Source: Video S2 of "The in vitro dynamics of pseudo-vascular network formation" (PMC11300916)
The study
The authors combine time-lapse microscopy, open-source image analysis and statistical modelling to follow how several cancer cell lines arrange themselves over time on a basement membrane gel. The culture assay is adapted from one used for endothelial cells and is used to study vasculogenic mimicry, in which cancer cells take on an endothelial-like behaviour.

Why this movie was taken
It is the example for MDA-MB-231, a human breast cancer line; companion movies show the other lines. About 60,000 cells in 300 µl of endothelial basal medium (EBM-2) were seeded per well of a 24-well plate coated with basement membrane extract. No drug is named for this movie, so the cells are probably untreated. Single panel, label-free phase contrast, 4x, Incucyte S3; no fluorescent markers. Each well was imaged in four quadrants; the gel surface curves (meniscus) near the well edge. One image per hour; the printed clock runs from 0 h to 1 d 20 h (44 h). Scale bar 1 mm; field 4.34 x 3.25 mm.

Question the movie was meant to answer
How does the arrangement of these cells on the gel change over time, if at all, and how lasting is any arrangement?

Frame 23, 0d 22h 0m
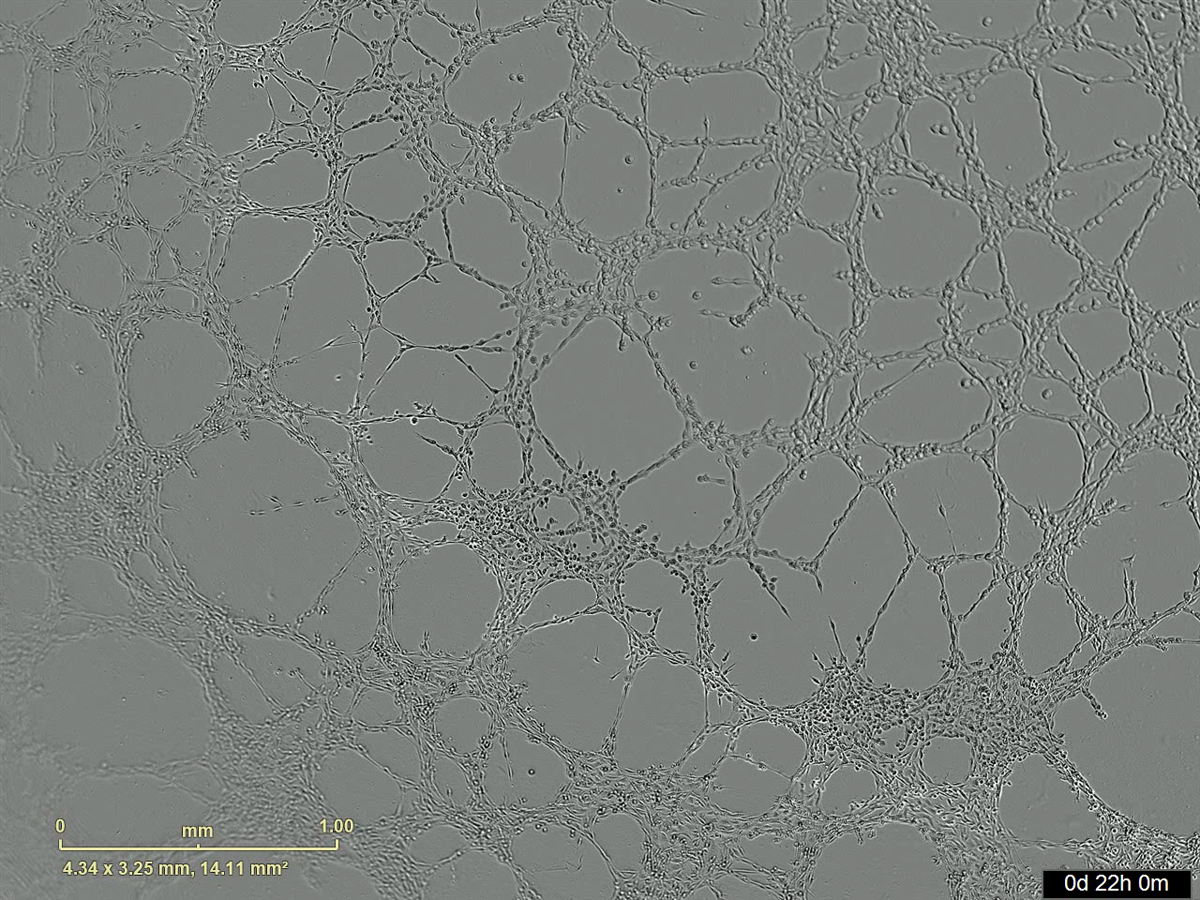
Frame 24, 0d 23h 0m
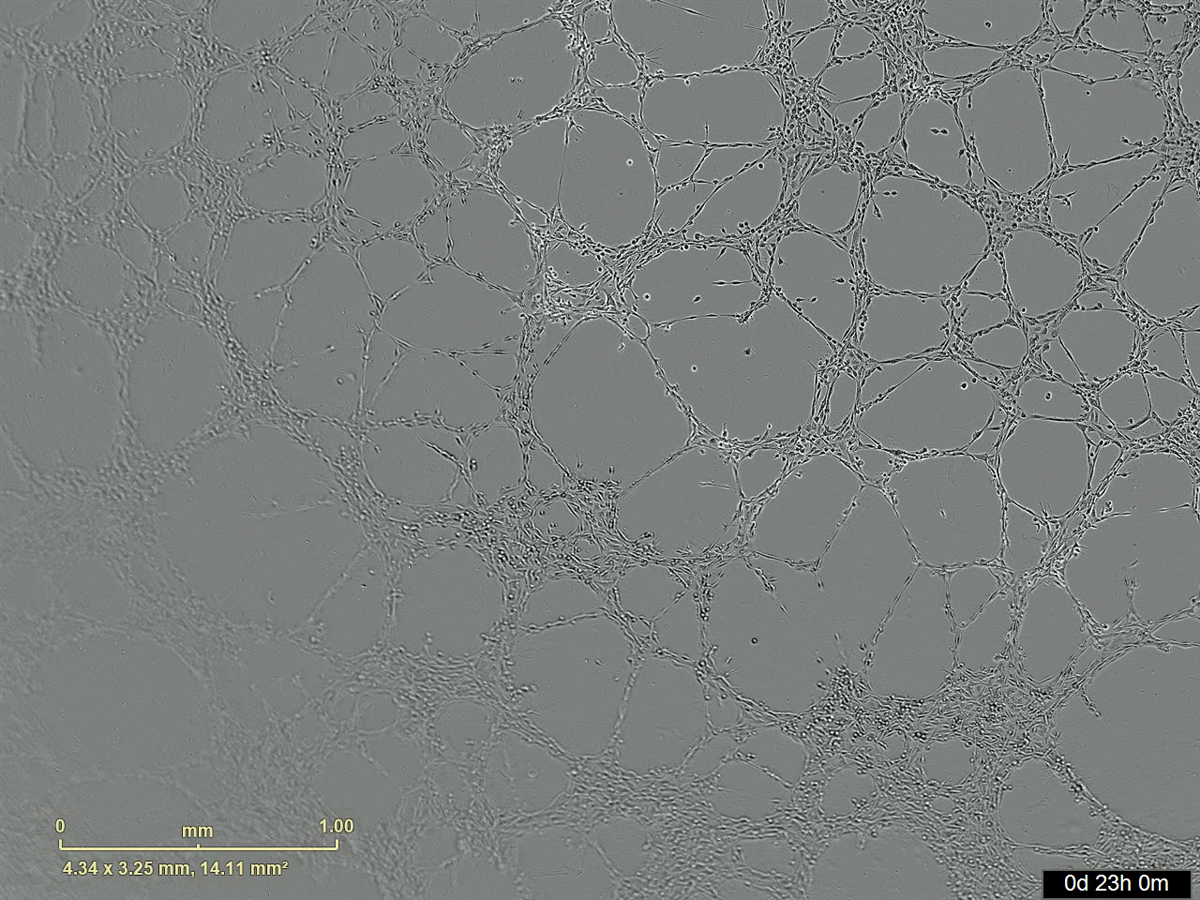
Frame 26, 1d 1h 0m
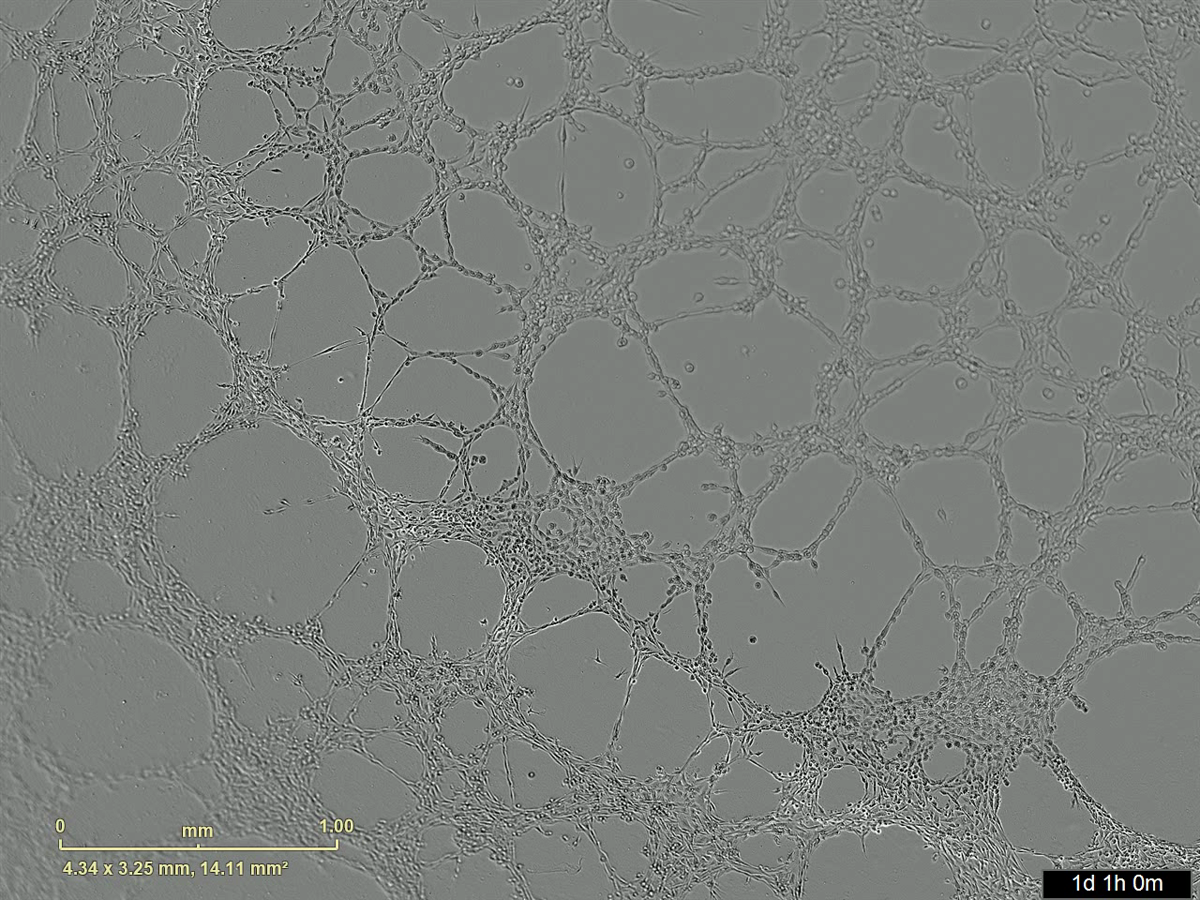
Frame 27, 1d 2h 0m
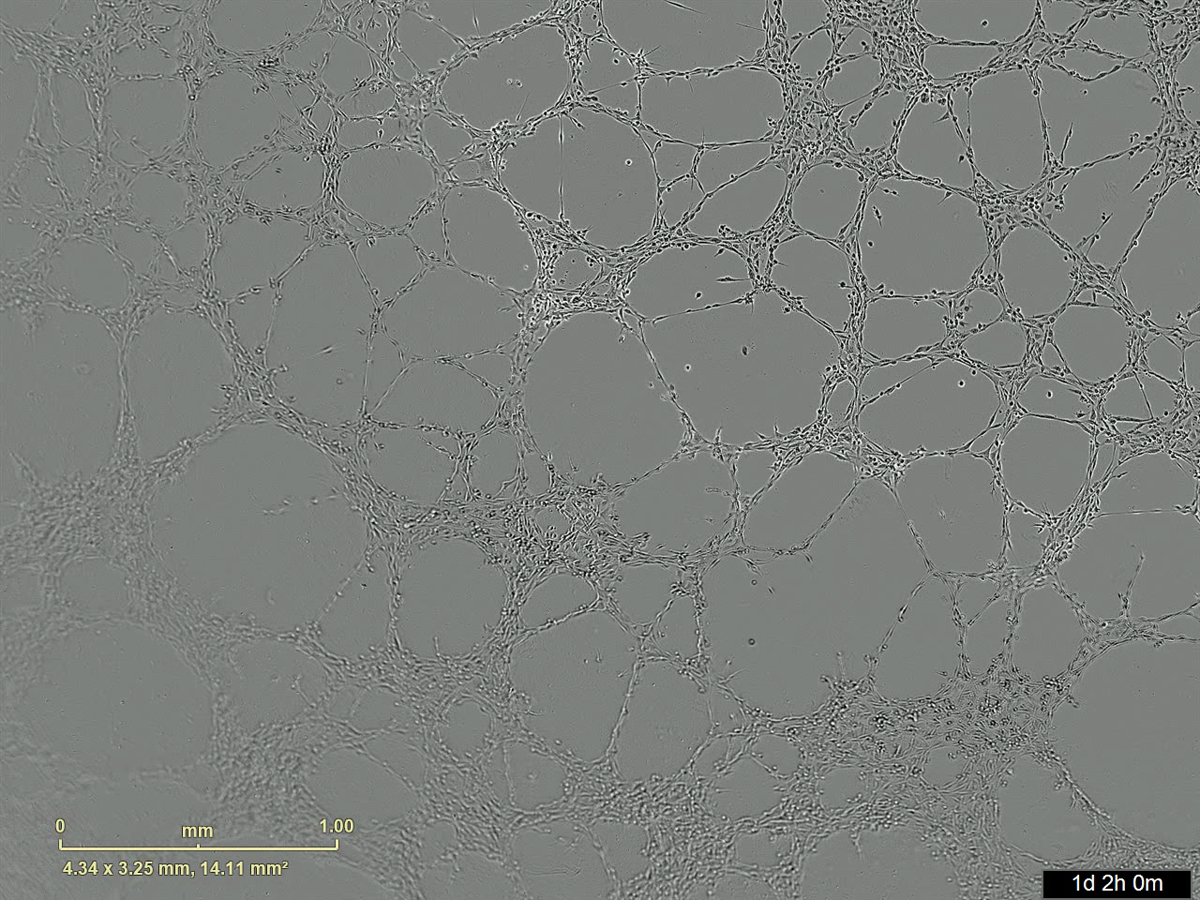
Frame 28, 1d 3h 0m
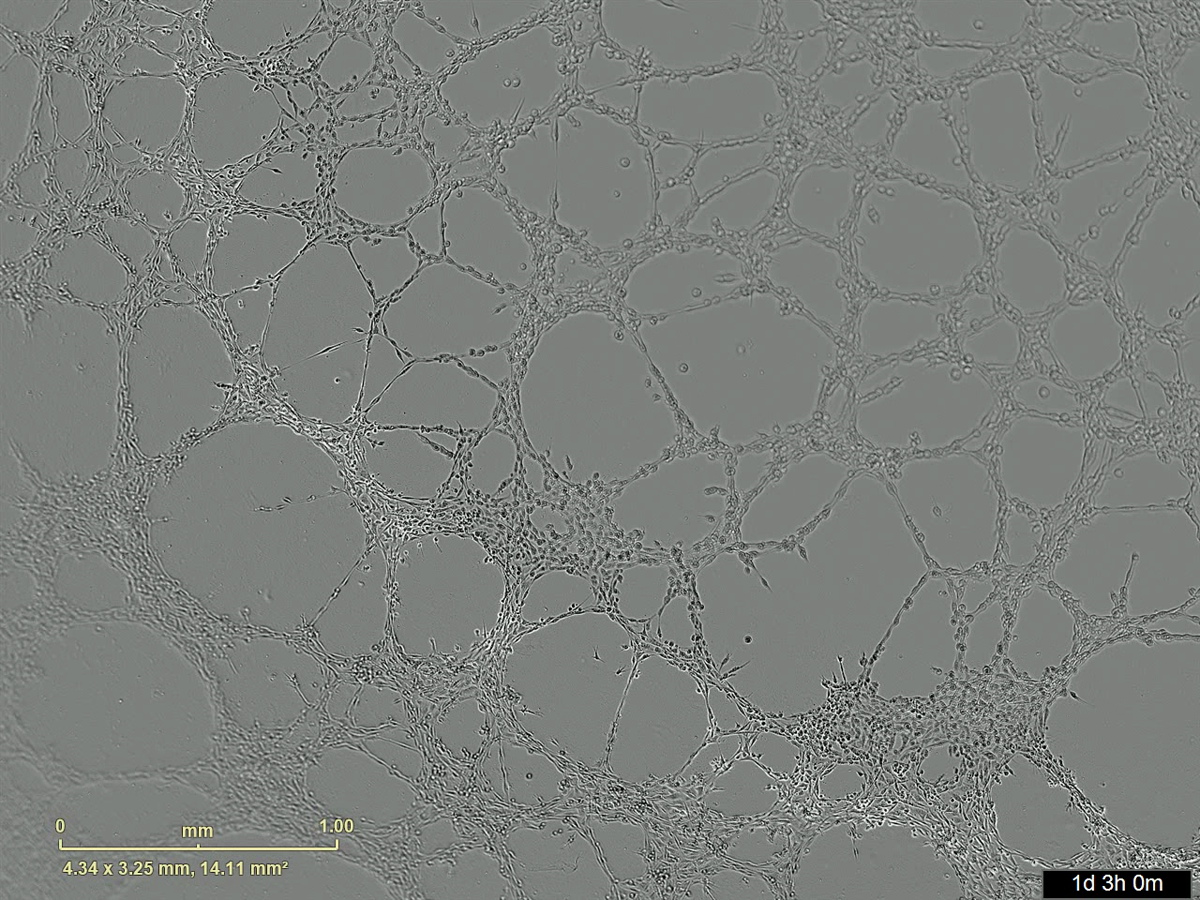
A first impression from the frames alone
A bent strand straightens slowly after its third arm is lost: an unplanned laser-cut experiment. Seen: at about 22 h the strand has a sharp elbow where a downward strand had recently been attached. After that arm is lost, the elbow moves up and left by roughly 0.2-0.3 mm by 44 h. The slanted part lengthens from roughly 0.35 to nearly 0.5 mm and thins, the horizontal part shortens, and the line ends nearly straight. Established: a three-way junction under tension should straighten when one arm is lost. Inference: the two remaining arms carry tension, but relaxation takes many hours, so cell-gel adhesion or drag on the gel probably sets the pace, or cells zip into the neighbouring cord. The notes treat this only as a slender strand that holds.

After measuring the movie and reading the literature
Bent cell strand straightens around a side-strand's break
In one breast-cancer cell network, a bent strand straightened over about ten to twenty hours around the time a side-strand attached to it broke, but the straightening began one to three hours before the break could be seen, so the break is not shown to have caused it.

What could not be tested comes first. Nothing was cut, no force was measured, myosin was not inhibited, and images are an hour apart. The one timing test available went against a simple cut: of three arm losses measured in this well, none showed a clear change of rate at the visible break.

The observation itself holds. MDA-MB-231 cells on basement membrane gel form a net whose openings merge and enlarge. A downward side-strand on a bent strand is whole at 21 h and broken at 22 h. By 44 h the bend has moved about 270 µm up and left and opened from about 107 to 160-170 degrees. The slanted arm grew from 350 to 434 µm and the horizontal arm shrank from 224 to 128 µm. A trace that did not use my bend points agrees until about 34 h, then cuts the small remaining corner. A textured patch on the gel stayed put; a settled dot shifted slightly left, much less than the bend. Relative to its own two ends the bend still moved, and motion of the ends alone would have deepened it.

The stub of the lost arm travels with the bend, which argues against cells crawling through a fixed bend. That fits strands under tension, slowed by drag or adhesion, with fitted times of 7 to 10 h. Tension and drag remain inferences.

The trigger is the weak part. The bend was deepest at 19 h and was flattening at the same slope before and after the gap. Its earlier deepening was mainly one step at 15-16 h that depends partly on where the ends were marked. A neighbouring tether lost its end at 18-19 h. A second cord lost most of its bend before its arm visibly parted: sag 83, 37 and 2 µm at 27, 30 and 33 h, gap at 31 h. A third junction kept moving at a similar speed. Either tethers lose load as they thin, or arm loss is a bystander of general coarsening. None of four other movies gave a clean repeat; they were judged by eye, and in U87MG a curved strand stayed bent for about 6 h.

The source paper plots the coarsening for this line: fewer and larger meshes from 8 to 40 h. It follows no single junction in what I read. The nearest known work reports narrow strands breaking and retracting, holes merging, and contractile creep of the cell-gel layer over hours. What is left as new is one junction's time course, with onset before the visible break. Useful next: minute-scale imaging, real cuts, beads and myosin inhibition.

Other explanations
1. General coarsening: strands straighten and openings enlarge as the net contracts, and arm loss is a consequence or bystander (35%). For: onset before the gap in events 1 and 2, no clear rate change in event 3; the paper's own plots show meshes falling and mesh size rising for this line. Against: passive movement of the ends alone would have deepened the bend. It shares tension with the main reading and differs in what triggers the motion.
2. Zipping of the horizontal arm into the left cord as main cause (8%; may also contribute). For: that arm shortens from 224 to 128 µm and the left node thickens. Against: the stub moves with the elbow and the whole bend shifts off its line. Not separately measured.
3. Directed crawling of cells at the elbow without strand tension (5-6%). Untested; the speed, about 13 µm/h, does not exclude it.
4. Drift, focus or display artefact (under 2%): fixed gel patch and motion relative to the strand's own ends speak against it.

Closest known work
Nearest, PMC6834294 (opened), Matrigel patterning reflects multicellular contractility: in endothelial cells, fibroblasts, A431 and HT29, long narrow clusters break and retract, adjacent holes merge, and cells move with local gel, explained as contractility-driven creep over hours, with myosin inhibition. Same: breaking strands, merging holes, hour-scale creep, adhesion to the gel. Differs: cell lines; no single junction followed through arm loss in the passages read. Left as new: one junction's time course in MDA-MB-231, with onset before the visible break.
PMC5478281 (opened), axon zippering: junctions governed by tension and adhesion, coarsening network, paths straighten when pulled. Differs: axons, minutes, zippering.
PMC6327038 (abstract opening only): cell-force matrix reorganisation in network assembly.

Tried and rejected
Unconstrained automatic trace took the neighbouring cord; replaced by a blocked-route trace checked by eye, which cuts the corner late. Drift, focus and duplicate checks. End motion as sole cause: rejected, it would deepen the bend. Two further arm losses as repeats: points read by hand, no clear rate change at the break. Broken-line onset: too loose to place it after the break. Four other movies: no clean repeat. Searches for cut or laser-cut cords on gel: nothing closer. The 'unplanned laser-cut' analogy is not kept.

